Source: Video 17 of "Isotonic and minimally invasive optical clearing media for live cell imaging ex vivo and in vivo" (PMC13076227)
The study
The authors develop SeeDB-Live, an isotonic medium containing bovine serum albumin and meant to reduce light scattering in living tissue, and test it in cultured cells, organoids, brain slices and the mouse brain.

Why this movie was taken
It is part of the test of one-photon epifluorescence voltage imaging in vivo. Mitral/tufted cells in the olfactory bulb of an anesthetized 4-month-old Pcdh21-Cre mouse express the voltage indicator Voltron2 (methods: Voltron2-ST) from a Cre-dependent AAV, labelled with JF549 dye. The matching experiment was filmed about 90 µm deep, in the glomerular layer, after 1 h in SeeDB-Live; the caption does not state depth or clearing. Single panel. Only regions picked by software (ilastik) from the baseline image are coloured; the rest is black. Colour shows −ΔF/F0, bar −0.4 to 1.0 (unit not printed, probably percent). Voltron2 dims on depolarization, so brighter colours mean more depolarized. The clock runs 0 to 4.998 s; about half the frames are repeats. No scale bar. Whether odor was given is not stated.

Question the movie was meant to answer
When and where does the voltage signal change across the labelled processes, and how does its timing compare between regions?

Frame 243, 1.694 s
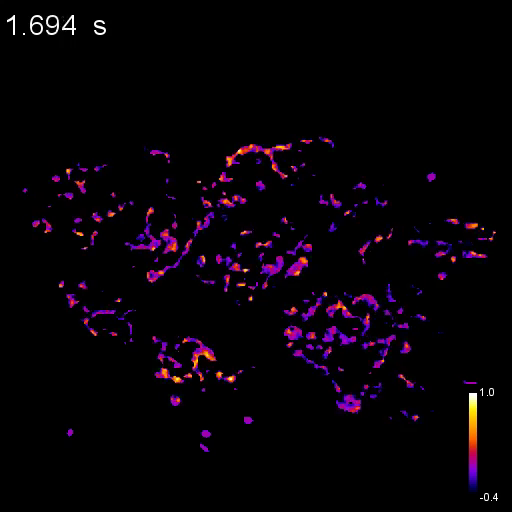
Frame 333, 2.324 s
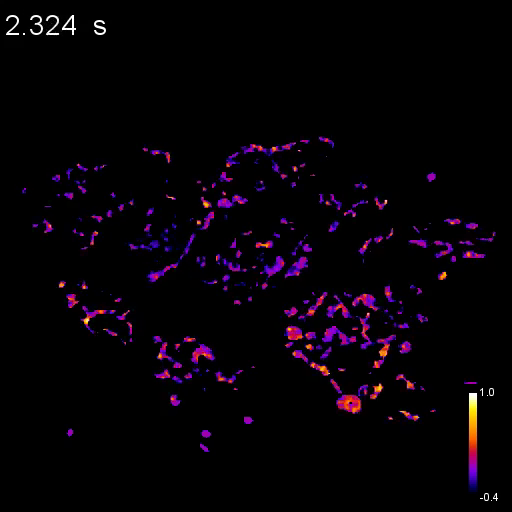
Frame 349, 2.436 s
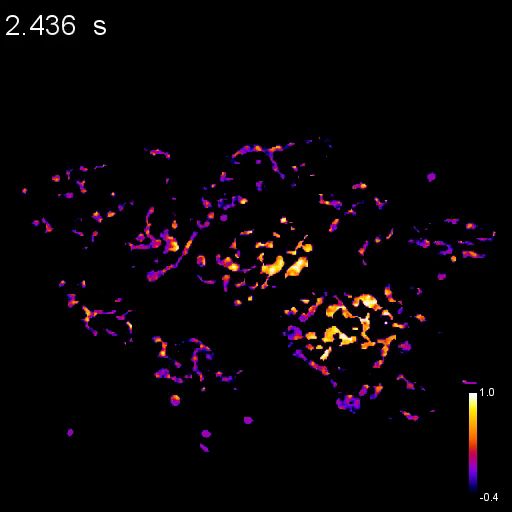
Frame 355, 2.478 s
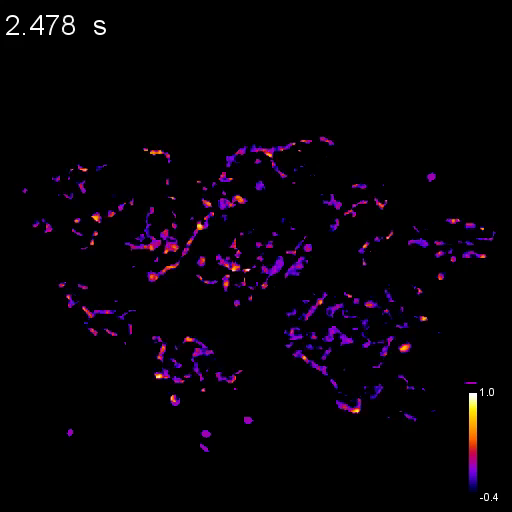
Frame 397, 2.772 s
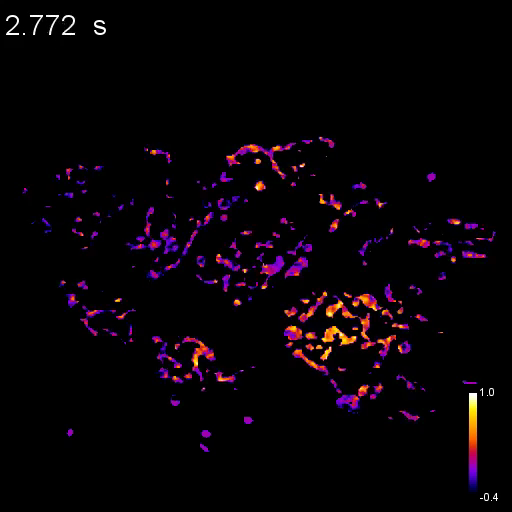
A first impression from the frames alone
A subset of one glomerulus-like cluster keeps its own timing, sometimes earlier than the other tufts. Seen: this subset rises at 1.274-1.288 s (core 1.330-1.344) and 2.702-2.716 s (core 2.772), fires nearly alone at 2.268 and 3.920 s, joins at 1.834 and 4.172 s, is left out at 2.436 s and is the strongest part at 4.844 s. Inference: at least two cells, possibly of different types, share the cluster, the subset having a lower threshold or earlier input. Tufted cells are known to respond earlier in the breathing cycle than mitral cells, so a tufted/mitral split is one possibility. It challenges a picture of uniformly coupled sister cells, but the borders are inferred and two adjoining glomeruli remain possible.

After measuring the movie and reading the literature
Part of one glomerulus spikes on its own
Inside one odor-processing unit of a mouse olfactory bulb, a few structures along one edge fired 2 of their 5 large voltage spikes while the centre was quiet, probably because they belong to a separate nerve cell, and the paper's own figures already plot them separately.

First, what failed. The claim that this subset is earlier needs a lead above chance, and it is not there: subset humps precede 5 of 9 core bursts against 3.7 expected (p=0.29), and the cross-correlation peaks at zero. A mild skew towards the subset leading (p=0.04) weakens when spikes are clipped (p=0.13). Tracing, which would prove separate cells in one glomerulus, cannot be run on this movie.

A glomerulus gathers the dendritic tufts of several sister mitral and tufted cells. They share sensory input and are electrically coupled, so slow voltage should move together even when spikes do not. In one such cluster, a round profile and an oblique process on the left edge do spike partly on their own. Two of their five large peaks (2.268 and 3.920 s) find the core quiet, and six of ten core peaks find the subset quiet. The same test on halves of the core, or on random core pixels of the subset's size, finds none. Three of five subset peaks coincide with core peaks, more than chance (p=0.03). Two left-edge tufts join the subset, one is mixed and one follows the core.

Separate sister cells are the best reading (about 82%, inferred). Slow voltage is shared (r=0.64) and neither full-trace nor spike-clipped clustering separates the groups; clustering by spike synchrony does, with a one-frame tolerance, but mostly not at zero lag. A single mitral cell in a slice rises together along its length (0.82-0.92). Against this, dendrites of one cortical neuron in the paper also show many asynchronous ticks, so branch-local events remain possible, as does a neighbouring glomerulus. Cell type, threshold and input timing are untested, and nothing here contradicts coupling between sisters.

The source paper already holds the finding. Fig. 6j labels the round profile (76), the process (83) and the core (94) and plots their traces. Extended Data Fig. 10a-b separates them as C4-1 and C4-2, and 10d colours them by different phase, C4-1 slightly earlier without odor, by eye. The text says each subcluster most likely represents a single neuron. Timing diversity among sister cells is also known: latencies of sister superficial tufted cells vary by 45 ms (PMC6597857), and sister cells of the M72 glomerulus respond with diverse timing (PMC5890244).

What is left is a possible, undiscussed phase lead in one glomerulus, which this five-second clip does not support.

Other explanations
1) Two adjoining glomeruli (about 11%). For: S lies on the border, its process points to the lower soma 166. Against: S follows the core (r 0.59), not 166 (0.08), and the authors' k-means puts S in C4. Not excluded without tracing.
2) One cell with branch-local spikes or failures (about 5%). For: asynchronous ticks among dendrites of one cortical neuron (in part probably detection noise). Against: the slice mitral cell fires throughout; S and core each fire large spikes with the other silent.
3) Noise, motion or display artefact (about 2%). Against: size-matched core controls give 0 unmatched peaks; no repeats among the analysed odd-numbered frames; split-half map r=0.58.
Separate question, the lead: chance, 14 ms sampling or the 25-frame median baseline explain it about as well as a true small lead. Against chance: skew p=0.04 and a slightly earlier colour for C4-1 without odor (by eye).

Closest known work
PMC13076227 (source, opened): same animal, same structures, same partition.
PMC6597857 (opened), nearest outside paper: sister superficial tufted cells in 14 glomeruli of 6 anesthetized mice differ in inhalation-linked onset latency (SD 45 ms). Same: timing diversity within one glomerulus. Differs: calcium imaging, odor, artificial inhalation. It found mitral and tufted latencies overlapping, except for earlier CCK+ superficial tufted cells, so earliness cannot name the type.
PMC5890244 (opened): sister mitral/tufted cells of the M72 glomerulus respond to odors with diverse timing; extracellular spikes in awake mice.
Not opened, only cited in these: Dhawale 2010; Fukunaga 2012, 2014.
Left as new: nothing established; only an undiscussed possible phase lead of C4-1.

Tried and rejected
Lead over the core: peak lag 0 ms; 5 of 9 bursts, p=0.29; skew p=0.04, 0.13 spike-clipped, mostly in the first half of the movie. Burst-triggered S before the core stayed at or below its null 97.5% limit. Lead over the rest of the field: weak, maxima at the edge of the lag range. Full-trace and spike-clipped clustering: no split. Zero-lag spike clustering: splits in 1 of 6 cuts. Aligning the clip with Extended Data Fig. 10b by intervals: no secure match, so odor state stays unknown. All left-edge tufts as one group: rejected, 114 follows the core and 106 is mixed.

